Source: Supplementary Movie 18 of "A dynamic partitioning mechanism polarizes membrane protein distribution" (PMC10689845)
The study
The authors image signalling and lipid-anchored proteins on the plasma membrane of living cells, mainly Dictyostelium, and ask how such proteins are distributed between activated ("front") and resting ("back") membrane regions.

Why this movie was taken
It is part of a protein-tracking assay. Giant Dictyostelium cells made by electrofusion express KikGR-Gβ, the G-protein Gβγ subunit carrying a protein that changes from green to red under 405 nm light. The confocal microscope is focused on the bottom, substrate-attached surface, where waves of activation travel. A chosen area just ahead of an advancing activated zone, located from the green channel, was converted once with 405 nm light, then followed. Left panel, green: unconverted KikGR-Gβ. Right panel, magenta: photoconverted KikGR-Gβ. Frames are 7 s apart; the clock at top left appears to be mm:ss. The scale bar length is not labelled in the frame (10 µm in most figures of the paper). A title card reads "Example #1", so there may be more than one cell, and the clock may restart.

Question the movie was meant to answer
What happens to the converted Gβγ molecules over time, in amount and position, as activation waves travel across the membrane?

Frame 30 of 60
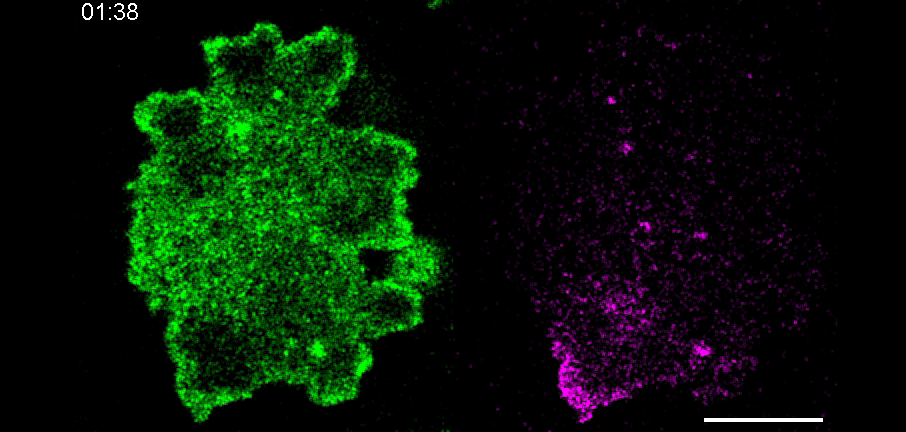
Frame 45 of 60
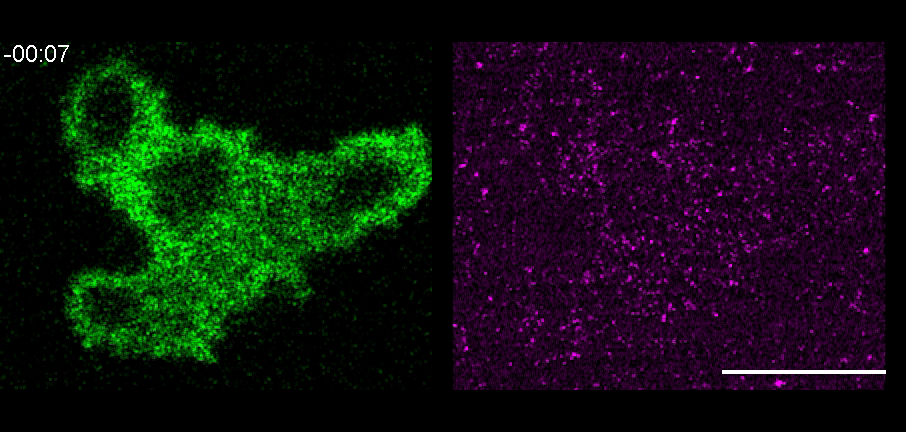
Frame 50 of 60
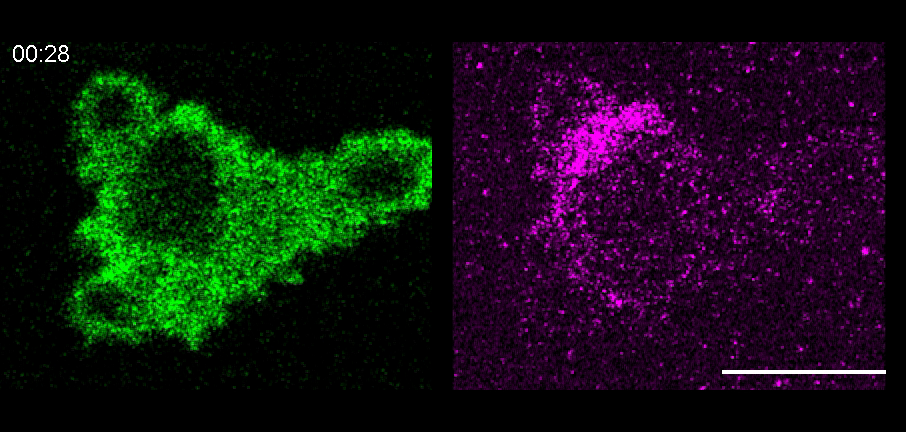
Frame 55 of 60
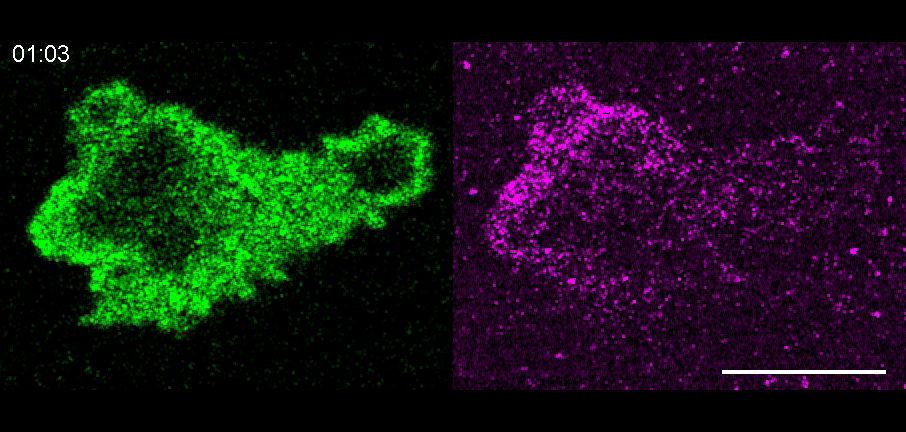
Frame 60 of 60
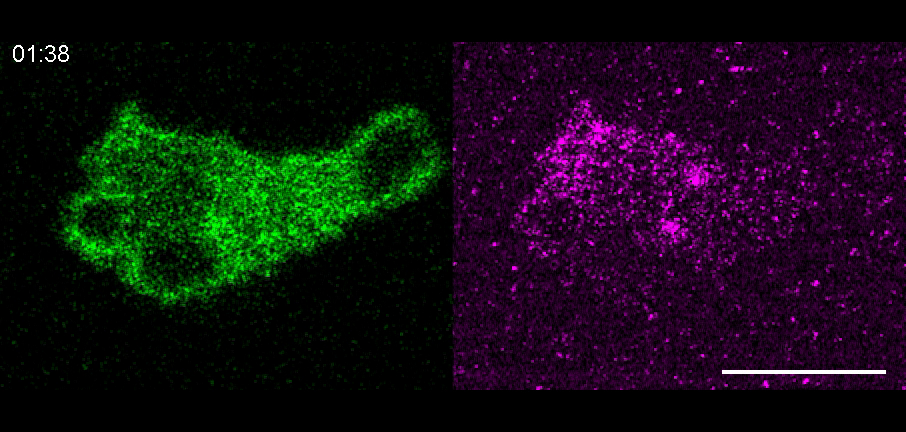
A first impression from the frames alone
The lobe advances while its tip is Gβγ-rich, and a depleted zone fills it only as it draws inward. Seen: the flank pushes out from about 00:49 to 01:10 with a broad Gβγ-rich wedge at its tip, and the depleted zone lies behind that wedge. By 01:24 a separate depleted zone occupies the lobe, and by 01:38 the lobe has drawn in. Established: front activation normally accompanies protrusion. Inference: the local order looks reversed. The edge may be pushed from behind by the wave or by pressure, or Gβγ may leave this membrane later than Ras/PI3K and actin switch on. If so, Gβγ depletion is a delayed readout of activation. Membrane curving up at the tip could fake the rich wedge.

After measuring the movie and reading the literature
Cell lobe advances with a resting-type tip
In one giant amoeba a side lobe moves outward while its tip still carries a marker of resting membrane; similar advances are a minority elsewhere, and the tip may be resting membrane displaced ahead of the activated zone, which this movie cannot prove.

What drives the lobe cannot be tested here: the cell has no PIP3, actin or cortex marker and no z-stack. What follows is one lobe in one cell, compared with other movies.

Gβγ is lipid-anchored and thinned out where Ras/PI3K signalling is active. Protrusion normally follows activation, so a lobe advancing with a Gβγ-rich tip looks reversed. That order is real: the tip wedge is 1.1-1.3 times body level and 2.2-3.2 µm wide in frames 53-57, with 0.16-0.26 of body behind it. Supplementary Fig. 10b shows this same cell, and the authors' mask at 70 s likewise places back-state membrane at the lobe tip and front-state membrane inside.

The timing needs correcting. The flank crept outward from before conversion. The conspicuous step is 2.8 µm in 14 s, preceded by local haze beyond the sharp edge: edge softness 1.0-2.0 µm at the lobe against a median 0.49 µm elsewhere, then 0.24 µm. I infer that an overhanging lobe entered the focal plane, though other margin stretches are sometimes as soft. Later narrowing of the wedge is mostly outer-edge withdrawal: its inner boundary stays put, and the base was already depleted.

Is Gβγ merely late? In Movie 2, PIP3 gain and Gβγ loss coincide within a frame and an imposed delay is recovered. But correlations are weak, cAR1 is not flat, and PKBR1 in poorly segmented Movie 1 peaks two frames late. Seconds remain open; more than a minute lacks support.

Does it recur? In Movie 2, 59 of 98 advance events are ordinary (PIP3-high, Gβγ-poor); 17 of 98 have Gβγ-rich, PIP3-poor tips, 15 of those with a PIP3 zone nearby. Some are body flanks; two are clear lobes by eye. One of these began PIP3-positive and its front withdrew as the tip went on. PKBR1 shows similar caps by eye. Two results count against making this a rule: wide caps are no commoner at advancing edges in any of four lipid-anchored-marker cells, and uniform cAR1 gives marker-rich tips in 125 of 129 events. Geometry can therefore supply the excess brightness, though not the lack of depletion at the tip.

The best reading is resting membrane displaced ahead of a confined activated zone. GFP-PH is already reported absent from Dictyostelium blebs (PMC4552846). What is left as new is small: Gβγ occupying the advancing tip of a few lobes. The mechanism is inference.

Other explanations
1. Geometry, folding or focus gives the brightness above body level: about 28% as the main cause. For: cAR1, a uniform marker, has wide bright margins at 23% of advancing points, marker-rich tips in 125 of 129 events, and brighter advancing than retracting rims (1.02 vs 0.86). Against: cap plus dark zone behind occurs at 2.6% of cAR1 advancing points versus 11.7% and 10.8% in the two Gβγ cells here; but only 0.6% in Gβγ Movie 2, and cAR1 never depletes, so the contrast is weak.
2. Gβγ leaves late (reader's delay): about 12%. Against: in Movie 2 the PIP3-gain/Gβγ-loss correlation peaks at lag 0 (-0.209; interpolated +1.9 s), and an imposed two-frame delay is recovered at 16.2 s. For or unresolved: for PKBR1 in Movie 1 the weak peak is at +2 frames (-0.106, poor segmentation); cAR1 itself gives -0.163 at +1 frame. A seconds-scale delay is open; one of over 70 s, as needed here, has no support in 1 of 1 Gβγ/PIP3 cells.
3. An activated strip too thin to see at the tip: about 5%.

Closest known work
Nearest opened: PMC4552846 (passages). In Dictyostelium, GFP-PH (PIP3) does not localise to blebs, and the PIP2 marker PTEN(G129E) is absent at first then accumulates before retraction. Same: advance without the front lipid marker. Differs: no Gβγ, no fused cells or ventral waves; there the back marker arrives late, here Gβγ is present throughout.
PMC6413885 (passages): cortical waves organise protrusions; no Gβγ tip order in the passages read.
Abstracts only: PMC7007555, PMC5800805 (blebs versus pseudopods); PMC11079865, PMC8479871 (curvature guides or pins PIP3 waves).
Left as new: only that Gβγ, a lipid-anchored back protein, occupies the advancing tip in 1 lobe here and 2 lobes of 1 cell in Movie 2.

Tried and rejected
Against the reading: whole-margin edge velocity has no useful relation to Gβγ in the queried cell (|r| at most 0.13). In Movie 2 advance goes with PIP3 (r=0.33) and 79% of fastest points are Gβγ-depleted; in example 1 interior Gβγ is lower where the edge advances (1.12 vs 1.40 static, 1.51 retracting). Wide bright caps are no commoner at advancing than other edges in 4 of 4 lipid-anchored-marker cells (0.25 vs 0.59, 0.30 vs 0.33, 0.38 vs 0.63, 0.013 vs 0.138), whereas cAR1 shows 0.23 vs 0.20. The marker-rich-tip event count is not discriminating without PIP3: 28 of 29 and 7 of 7 in the two Gβγ cells, but also 125 of 129 for cAR1. Movie 1 masks merged touching cells with an assumed scale, so its counts (21 of 92 rich/PIP3-poor, 0 poor/PIP3-high) are discarded. PIP3-rise event average had too few pixels for Gβγ (n=100). A check returned nothing and was rewritten. Kymograph inner boundary failed in frames 51, 52 and 60, and the hole tracker before frame 54 and at 60; those values are unused.

